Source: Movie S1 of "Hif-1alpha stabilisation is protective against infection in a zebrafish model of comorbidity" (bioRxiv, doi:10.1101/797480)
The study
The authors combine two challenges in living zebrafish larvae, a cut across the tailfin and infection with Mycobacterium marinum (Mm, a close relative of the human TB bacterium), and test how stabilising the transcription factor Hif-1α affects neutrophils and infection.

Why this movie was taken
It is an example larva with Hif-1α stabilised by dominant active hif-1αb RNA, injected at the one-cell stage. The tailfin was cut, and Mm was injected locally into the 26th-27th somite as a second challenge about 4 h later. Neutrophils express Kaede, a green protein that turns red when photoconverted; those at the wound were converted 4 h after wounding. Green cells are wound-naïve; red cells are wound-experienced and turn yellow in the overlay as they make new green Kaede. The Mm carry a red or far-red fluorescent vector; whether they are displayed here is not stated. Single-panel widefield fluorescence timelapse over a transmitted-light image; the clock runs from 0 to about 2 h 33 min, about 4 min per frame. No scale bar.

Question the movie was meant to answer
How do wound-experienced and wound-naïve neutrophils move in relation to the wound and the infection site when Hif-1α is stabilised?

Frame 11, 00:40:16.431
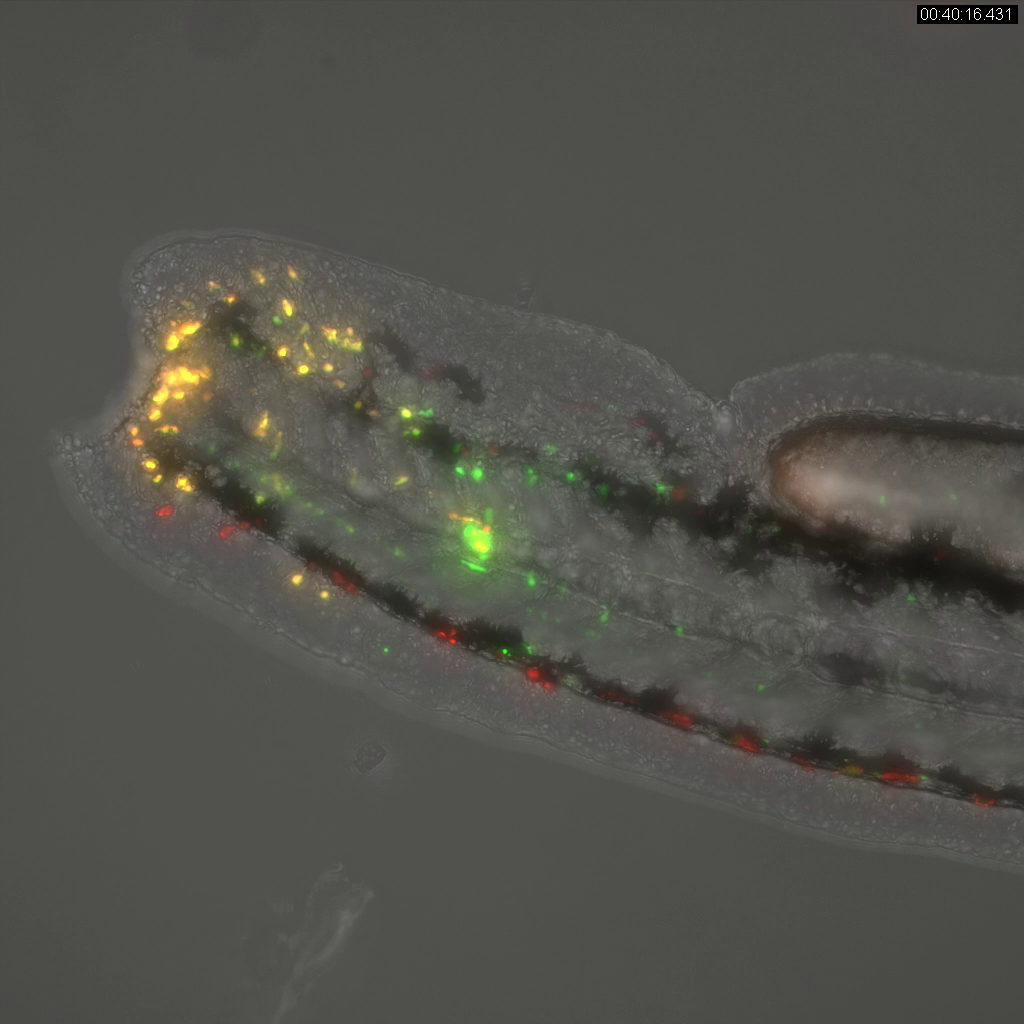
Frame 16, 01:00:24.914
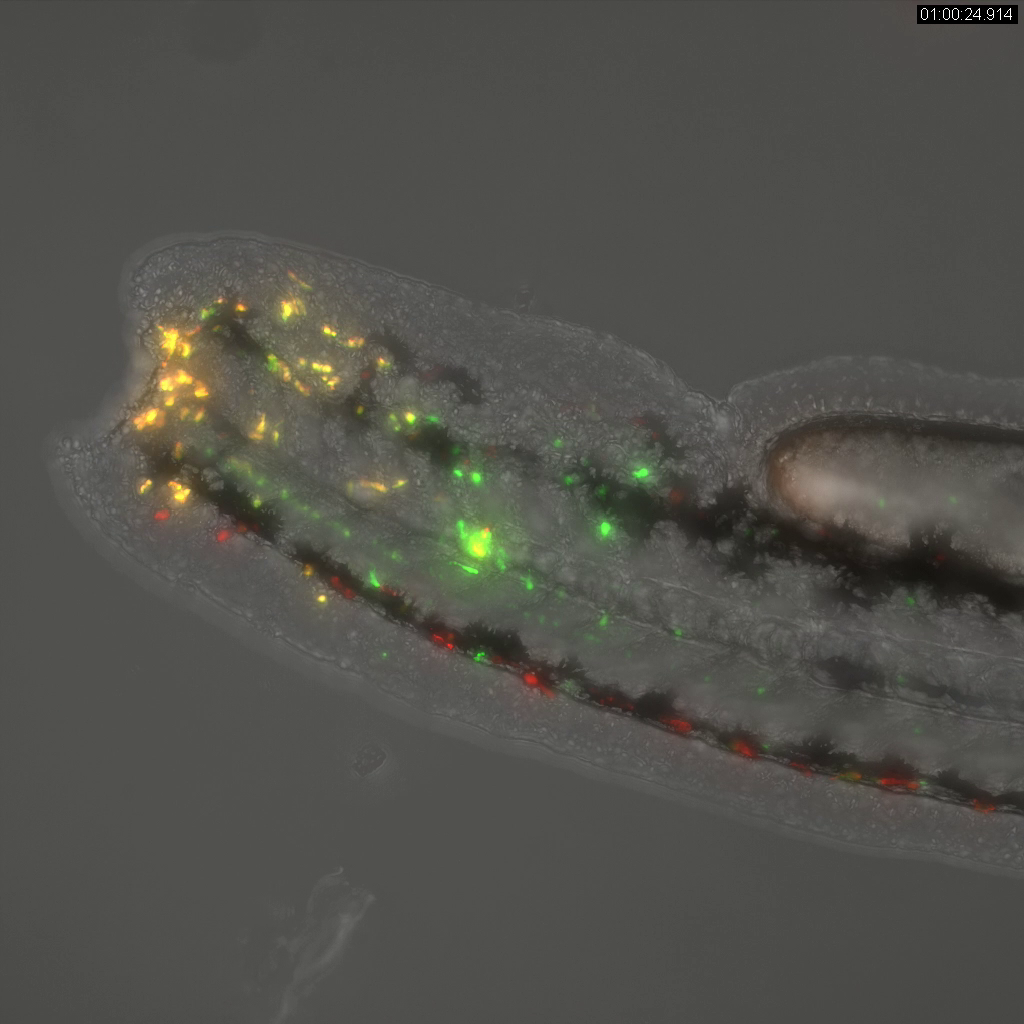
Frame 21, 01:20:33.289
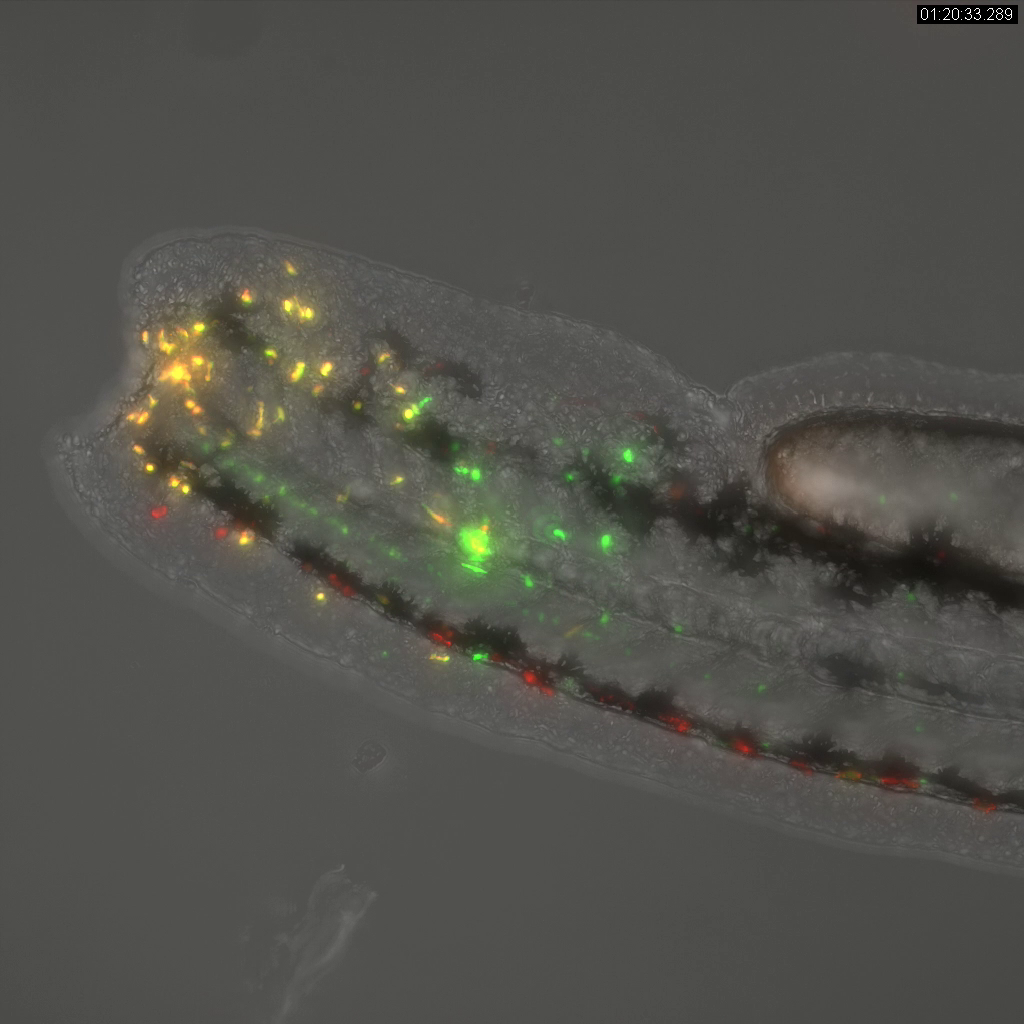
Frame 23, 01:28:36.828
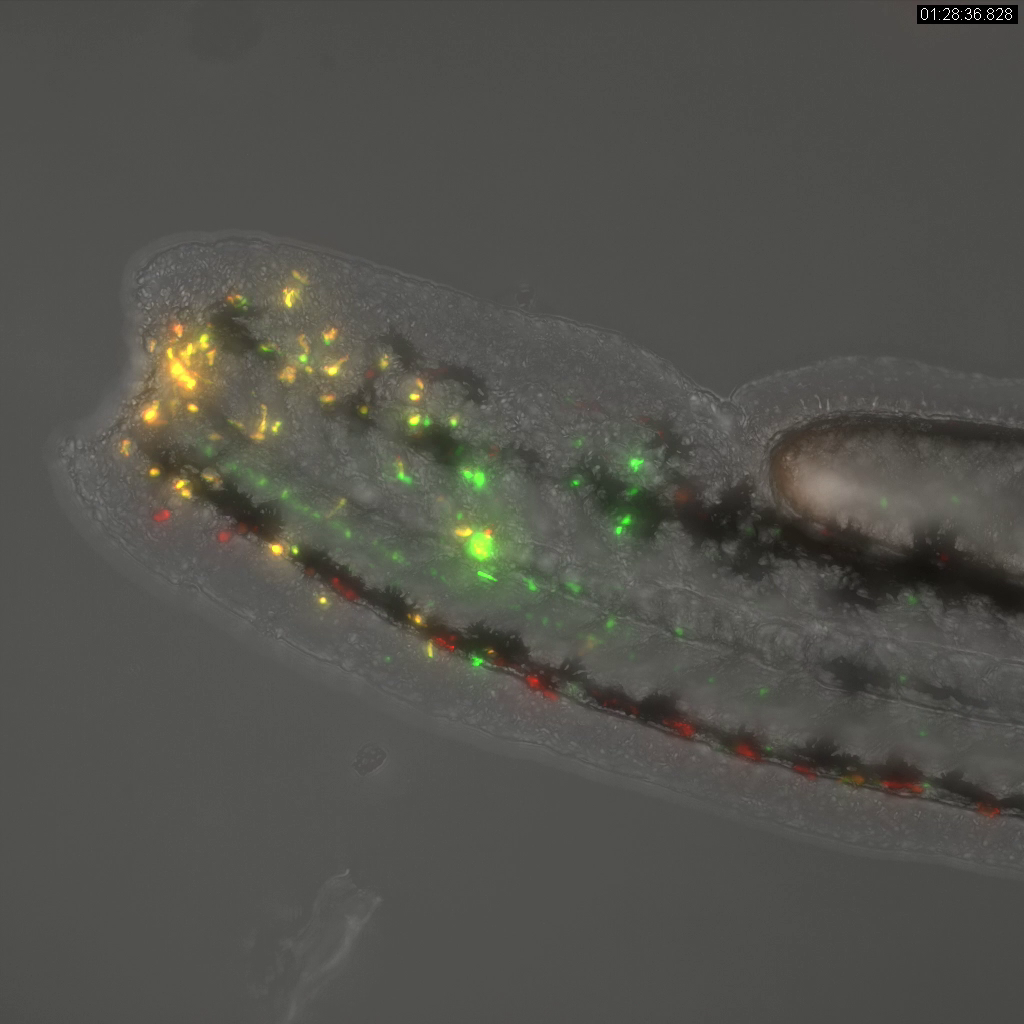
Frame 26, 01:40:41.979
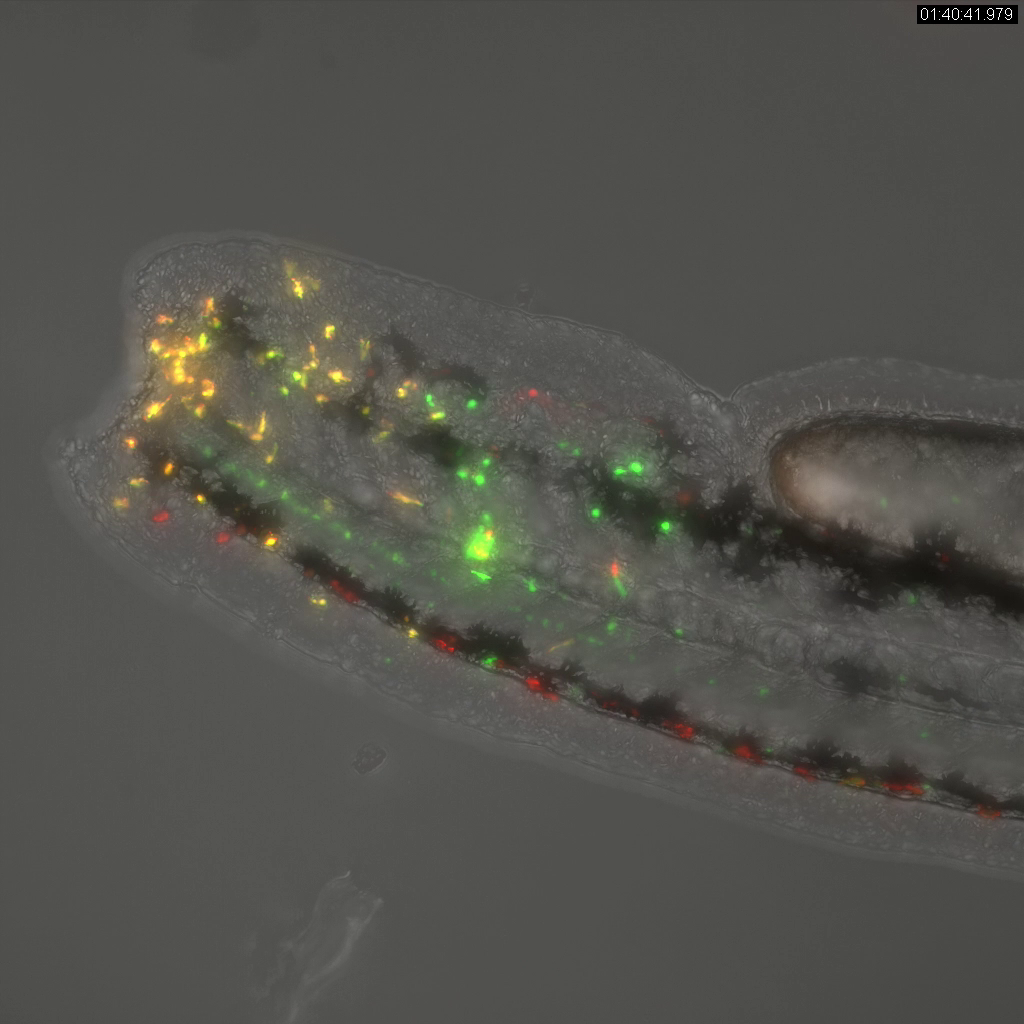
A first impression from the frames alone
One wound-experienced neutrophil shuttles repeatedly between the infection and a trunk position. Seen: the same cell contacts the cluster at about 28, 84 and 125 min, leaves by about 48, 96 and 141 min, and each time withdraws only partway towards the cut. Known: neutrophils can desensitise to a chemoattractant and switch between competing cues. Inference: cycles of receptor desensitisation and recovery, or a balance point between infection and wound signals, could make one cell oscillate. The background leads one to expect staying or leaving, not repeated commuting.

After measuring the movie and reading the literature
One neutrophil commutes to and from infection
In one fish, one immune cell that had been at the tail cut visited the infection three times, backing off along the same straight path to about the same point, some 40% of the way to the cut; the source paper already reports this shuttling and made the movie to show it.

Tests that would decide the cause cannot be run here: there is no sham, unwounded or control movie. One test came out against using geometry as support for a wound cue. The cell's track lies at 26.3 degrees, and the trunk's pigment stripe and the local tissue texture at 25.9 and 25.8 degrees. Pointing at the wound and following the tissue are the same direction in this fish.

The observation itself is correct, for one cell in one movie. After drift correction, a red-rich neutrophil enters from a dorsal position, joins a line beside the notochord and reaches the infection cluster three times: about 32-44, 85-93 and 125-137 min. It is away again by 48, 97 and 141 min. Its red-to-green ratio when free stays at 1.3-1.6, and the resident red bodies remain in the cluster when it leaves. Identity is weakest during the merge in frames 33-34 and the overlaps with a dim neighbour in frames 6 and 20.

From frame 8, one axis holds 99.5% of its positional variance, with 3 pixels of sideways scatter. The two complete outward turns lie 11 pixels apart, and a third withdrawal reaches the same place as the movie ends. That place is 42% of the way to the wound. The cell is not seen to return to the wound, although the legend says infection and wound sites.

The cause is open. Competing infection and wound cues remain my first guess, chiefly because the authors report such dithering in many cells with stabilised Hif-1α and in no controls. Reversal along a tissue path is nearly as likely: a one-dimensional walk using the cell's own steps gives three or more visits in about 10-34% of runs, against about 1% for an unconfined two-dimensional walk. These figures are not corrected for the cell having been picked as an example. Receptor desensitisation is untested, and in vitro work argues that adaptation alone does not cause such oscillation. I could not check the claim that wound-naive cells do not shuttle: my automatic linker missed two of the three visits of the known shuttler, so its negative result does not count.

The finding is not new. The source paper describes, discusses and titles this movie for it; its Fig 5 plots meandering index and speed only, and Fig S1 shows stills of recruitment. Oscillation between attractants is known in microfluidic devices. What is left is the straight path and partial withdrawal of this one cell.

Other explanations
1) Reversals within a linear tissue path, no wound cue needed: about 40%. For: track within 0.5 degrees of trunk axis and tissue texture, 3.2 px sideways scatter, repeated turning place; a 1D walk with the cell's own steps and reversal rate gives 3 or more visits in 34% of runs in a 150 px box and 10-12% with no wall or a 250 px box. Against: no barrier identified at the outer turning point; the cell entered the line from dorsal, so it is not confined to it throughout. 
2) Unconfined correlated random walk: about 3%. 0.9% of simulations give 3 or more visits, without correction for the cell having been selected. 
3) Different cells made the visits: about 7%. Against: similar red/green ratio and size, continuous track outside the cluster, resident red bodies still present. A swap in frames 33-34 cannot be excluded. 
4) Desensitisation and recovery cycles: possible sub-mechanism of the competing-cue reading; Byrne et al. argue adaptation alone does not explain oscillation. 
5) Drift, focus or display artefact: under 1%; the excursion is about ten times the drift.

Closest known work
Nearest: source preprint 10.1101/797480 (opened), same cell and movie; left as new only the straight track, its alignment with the trunk and the repeated turning place. PMC3897492 Byrne 2014 (opened, passages): neutrophils oscillate between opposing IL-8 and LTB4 gradients, adaptation alone judged insufficient; differs in being microfluidic. PMC6422936 Boribong 2019 (opened, passages): LPS-primed HL-60 cells oscillate in competing gradients; in vitro. PMC7940759 (opened, passages): model of that. PMC6856356 (opened, passages): Cxcr1 desensitisation and Cxcr2-driven bidirectional motility at zebrafish wounds; no second infection site in the passages read. PMC4661044 (opened, passages): reverse-migrated zebrafish neutrophils respond normally to second insults; no shuttling in the passages read. PMC3413999, drift-diffusion of reverse migration (abstract only).

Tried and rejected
A first segmentation script gave no output and was replaced. Tested: identity swap, stage drift, a 2D correlated walk and a 1D walk. Tested whether the direction of the track singles out the wound: it does not, since the trunk axis and tissue texture have the same angle. Tested other cells with an automatic linker: it failed its positive control (found 1 of the visitor's 3 visits), so it is not used as evidence. No boundary identified at the outer turning point. Searches did not return the published version or another in vivo case.

